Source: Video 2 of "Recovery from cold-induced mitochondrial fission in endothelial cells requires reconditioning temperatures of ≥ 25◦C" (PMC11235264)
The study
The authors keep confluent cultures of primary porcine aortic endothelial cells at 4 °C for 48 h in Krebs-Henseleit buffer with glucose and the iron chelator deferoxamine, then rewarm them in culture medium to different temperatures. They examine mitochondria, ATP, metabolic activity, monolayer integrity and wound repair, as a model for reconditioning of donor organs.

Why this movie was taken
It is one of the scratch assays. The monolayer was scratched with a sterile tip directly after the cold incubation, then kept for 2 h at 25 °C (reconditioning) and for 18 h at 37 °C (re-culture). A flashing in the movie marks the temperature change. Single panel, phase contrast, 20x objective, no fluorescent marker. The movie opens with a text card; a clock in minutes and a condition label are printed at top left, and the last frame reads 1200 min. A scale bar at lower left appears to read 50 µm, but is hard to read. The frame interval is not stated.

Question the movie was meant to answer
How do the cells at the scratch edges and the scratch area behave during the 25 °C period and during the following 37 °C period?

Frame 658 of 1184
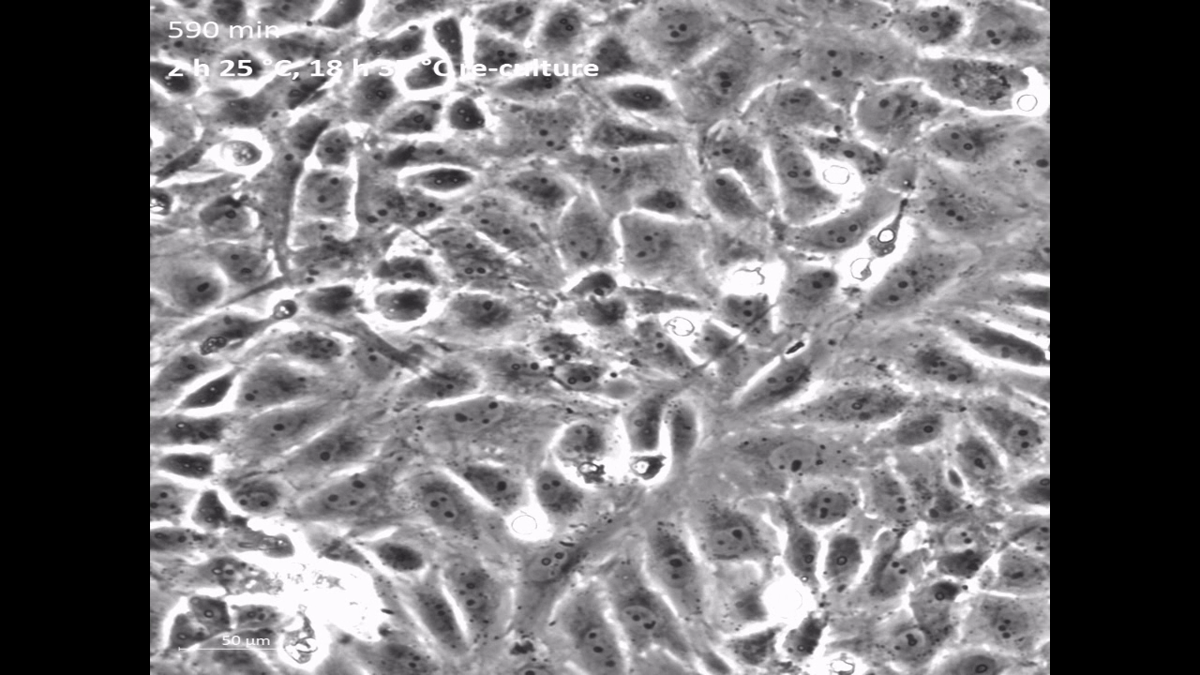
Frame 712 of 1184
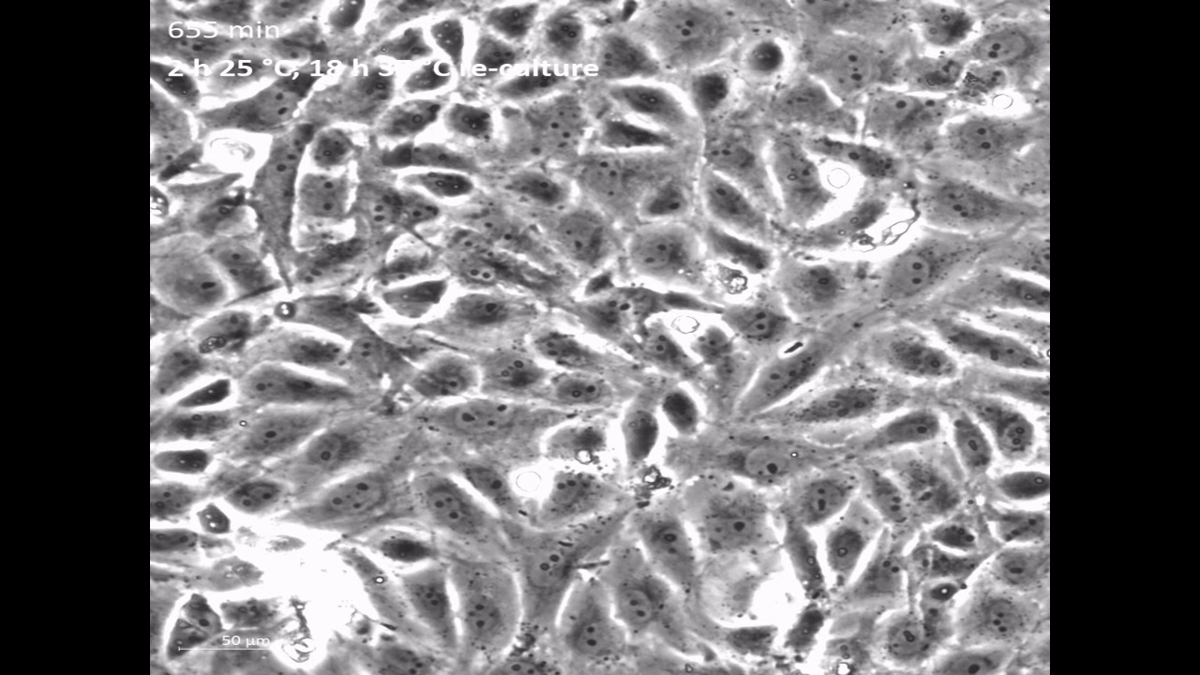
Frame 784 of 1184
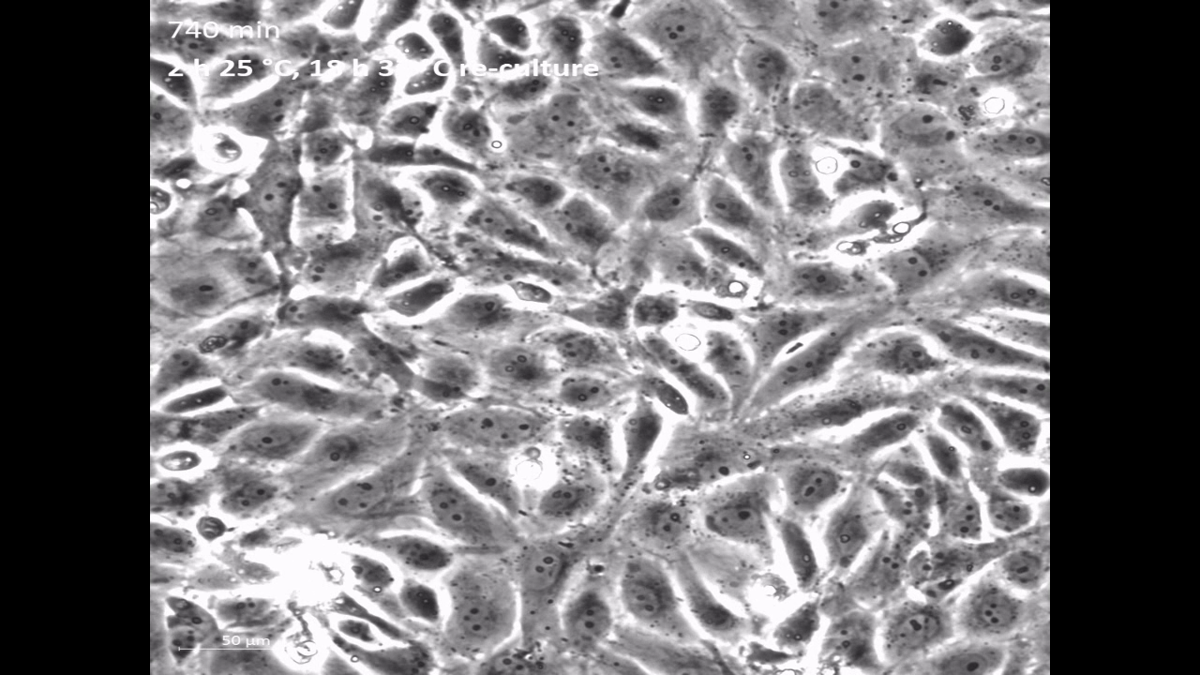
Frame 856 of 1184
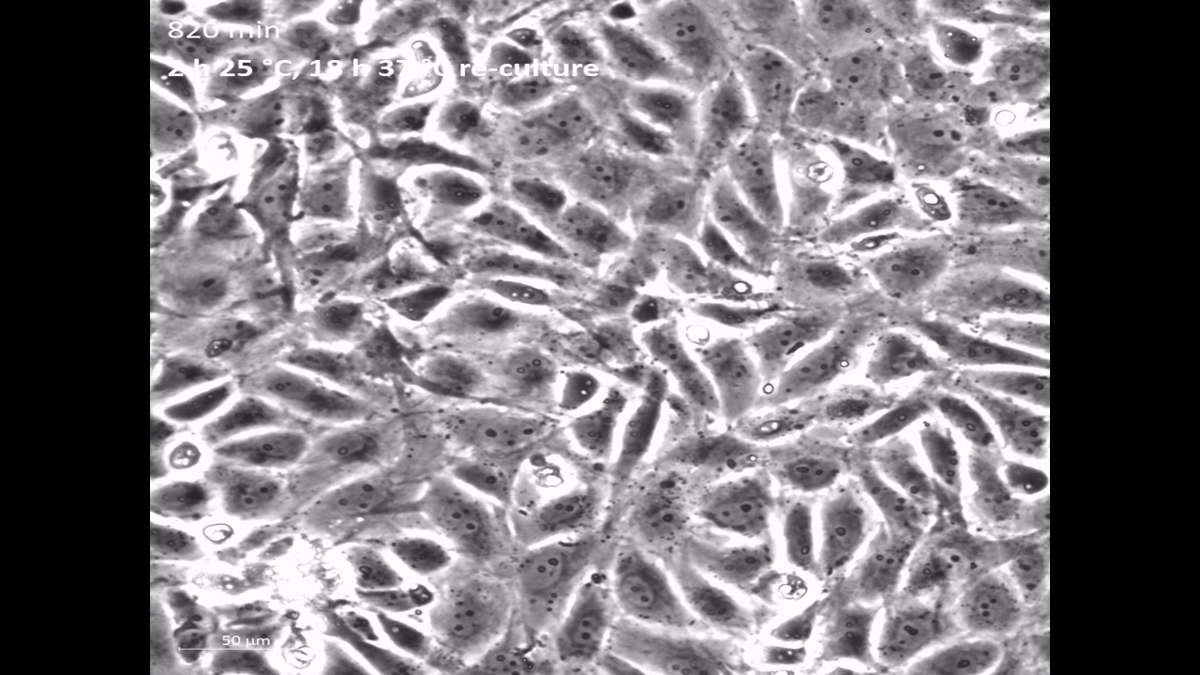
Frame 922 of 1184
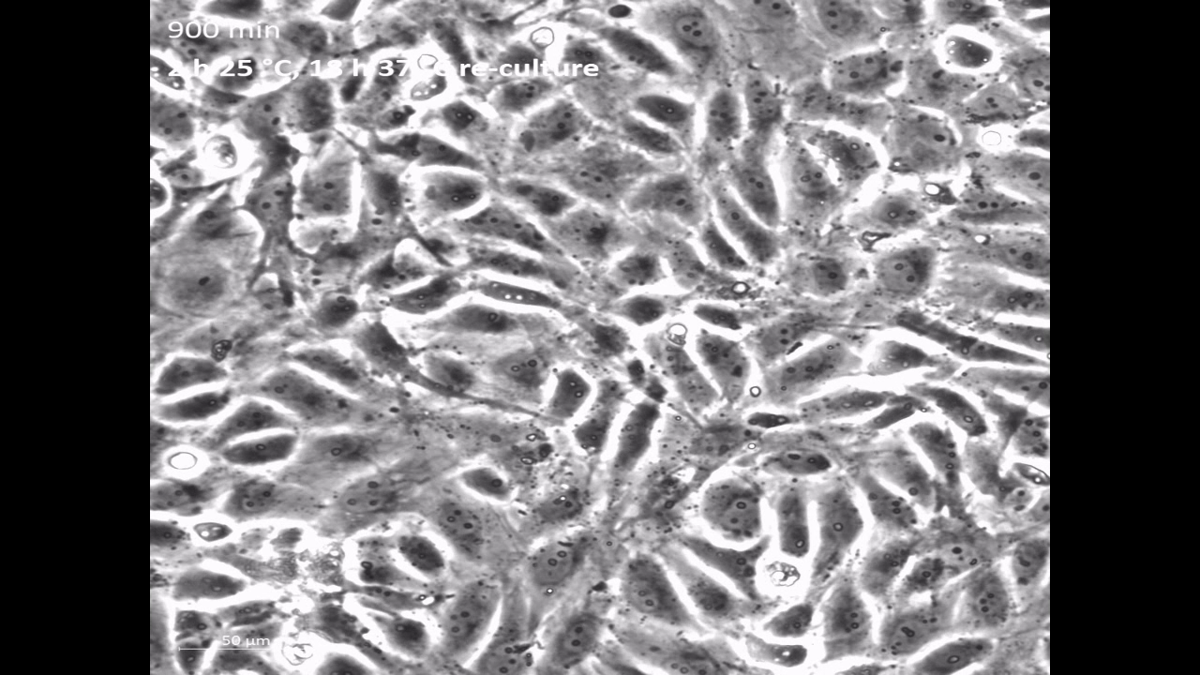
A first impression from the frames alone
Two adjacent cells compact in the same way, but one re-spreads and the other dies. By about 570-655 min both cells are dark, narrow and strongly haloed, with small bright dots inside. From about 765 to 900 min one widens again into a polygonal cell. The other becomes a vacuolated body and then a clear ring, shrinks, and is gone by about 1160 min. Compaction with bright inclusions therefore does not commit a cell to death here, and the late-damaged population may include rescuable cells. Calling this recovery from a death programme would be a guess; simple reversible contraction also fits.

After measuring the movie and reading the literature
Two cells contract; one re-widens, one dies
In one pair of neighbouring blood-vessel lining cells, both contracted hours after rewarming; one showed internal breakdown within about an hour and died, while the other stayed intact and widened again, which looks like ordinary reversible contraction rather than a rescue from death.

The observation holds for one pair of cells in one movie; what it means for survival cannot be tested here, because no death or mitochondrial signal was recorded.

About ten hours into the recording, two cells near the left border contract into dark, narrow, haloed bodies with bright dots. The upper one keeps its identity, marked by two nucleoli. Its dark area falls from 941 to 587 px and returns to 957 px. It re-widens but stays haloed and later elongates. The lower one clears from one end, fills with vacuoles, becomes an empty ring and shrinks away at the field edge.

'In the same way' is true for about an hour only. By about 630 min the lower cell's interior is patchy (standard deviation 24-27 against 14-17; bright fraction 0.10-0.19 against 0.01-0.03), roughly 100 min before the upper cell widens.

The shared bright dots are nucleoli, seen turning from dark to ringed to bright as the cells darken, and partly back in the survivor. Flat neighbours keep dark nucleoli, which rules out focus. Thickening as the cause is inferred.

Of 13 compact bright-dot cells found in this movie, by eye five widened again, one died, one became vacuolated, two could not be followed and four stayed compact without breakdown. A further cell just below the pair, missed by that list, also died, so in this local group two of three died. Compaction with bright nucleoli therefore does not commit a cell to death, but no rate follows from this tally, and nothing shows that the survivors were damaged or rescuable.

A cell between the two divides at about 755 min, and the upper cell's growth falls mainly during and after that separation, its side bulging toward the furrow. Endothelial divisions are known to move neighbours (PMC4268690). But growth starts slightly earlier, the dying cell's shrinkage could also free space, and no neighbouring division was seen at the four other widening cells. Division is a possible trigger in this one cell, not a general one.

The other movie gives no comparable pair, though its contrast is lower. The paper shows population-level retraction and re-spreading (Fig. 4), low late injury (Table 1) and proliferation (Fig. 6); Fig. 5 ends before the event, and the text read gives no single-cell fates. Reversal of a death programme, as in the anastasis literature (PMC6170572), has no positive evidence here. What is left is a minor single-cell example of known reversible contraction.

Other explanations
1. Recovery from an initiated death programme (anastasis-like) in A. For: shrinkage then return beside dying cells. Against: no blebbing, fragmentation or nuclear condensation seen; nucleoli stay discrete; smooth interior while B breaks down. Untested without reporters. About 6%.

2. Sublethal stress contraction after cold, no death programme engaged. Not separable from the best explanation by phase contrast; about 8%.

3. A different cell replaced A. Against: continuous tracking with two nucleoli. About 1%.

4. Focus or display change. Against: flat neighbours in the same crop do not change. About 2%.

5. Rounding for an aborted mitosis. Against: nucleoli persist, the cell stays elongated, and a real mitosis beside it looks different. About 3%.

Whether A contracted actively or was squeezed by neighbours is a sub-question of the best explanation and cannot be decided here.

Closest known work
Nearest: PMC11235264 (the source, opened): same cells, reversible retraction of the cold monolayer and low late injury. Left as new: only single-cell fates of one pair, plus a small by-eye tally.

PMC6170572 (opened in passages): anastasis review; shrunken dying cells recover, shown with mitochondrial, nuclear or caspase markers after removing an inducer. Same: shrinkage then recovery. Differs: no markers here and no apoptotic morphology in A.

PMC4268690 (opened in passages): HUVEC monolayer, 100 averaged divisions; tissue contracts toward the division site before cytokinesis and expands from the daughters afterwards. Same: divisions move endothelial neighbours. Differs: no cooling, no dying cells, no contracted neighbour that widens.

PMC6562445 (opened): neighbouring Dictyostelium cells cross the cleavage furrow; loose resemblance only.

PMC11169520 (opened): nucleoli as optically dense spots in quantitative phase imaging; indirect support, no thickness-inversion test.

PMC3720612 (not opened, listing only): mild 25 °C then 37 °C activates pro-apoptotic pathways.

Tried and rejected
Cell replacement and focus drift: rejected. Shared bright dots as vacuoles or condensed chromatin: rejected, they are traceable nucleoli; B gains true vacuoles later. Neighbour division as a general trigger of re-widening: tested at four other widening cells and not seen (0 of 4, a check, sampled frames only, crop about 140 px wide). Single-frame survey filters found 2-3 cells, in which two die and one re-widens; replaced by the multi-frame survey, which itself missed one dying cell. Checks printed nothing and are not used. A check loses B after about frame 777 and the later-compacting cell (track 11) from about frame 1000; those late fates rest on images. Comparison with Video_1 is weak: 5th-95th percentile 94-239 against 81-253.

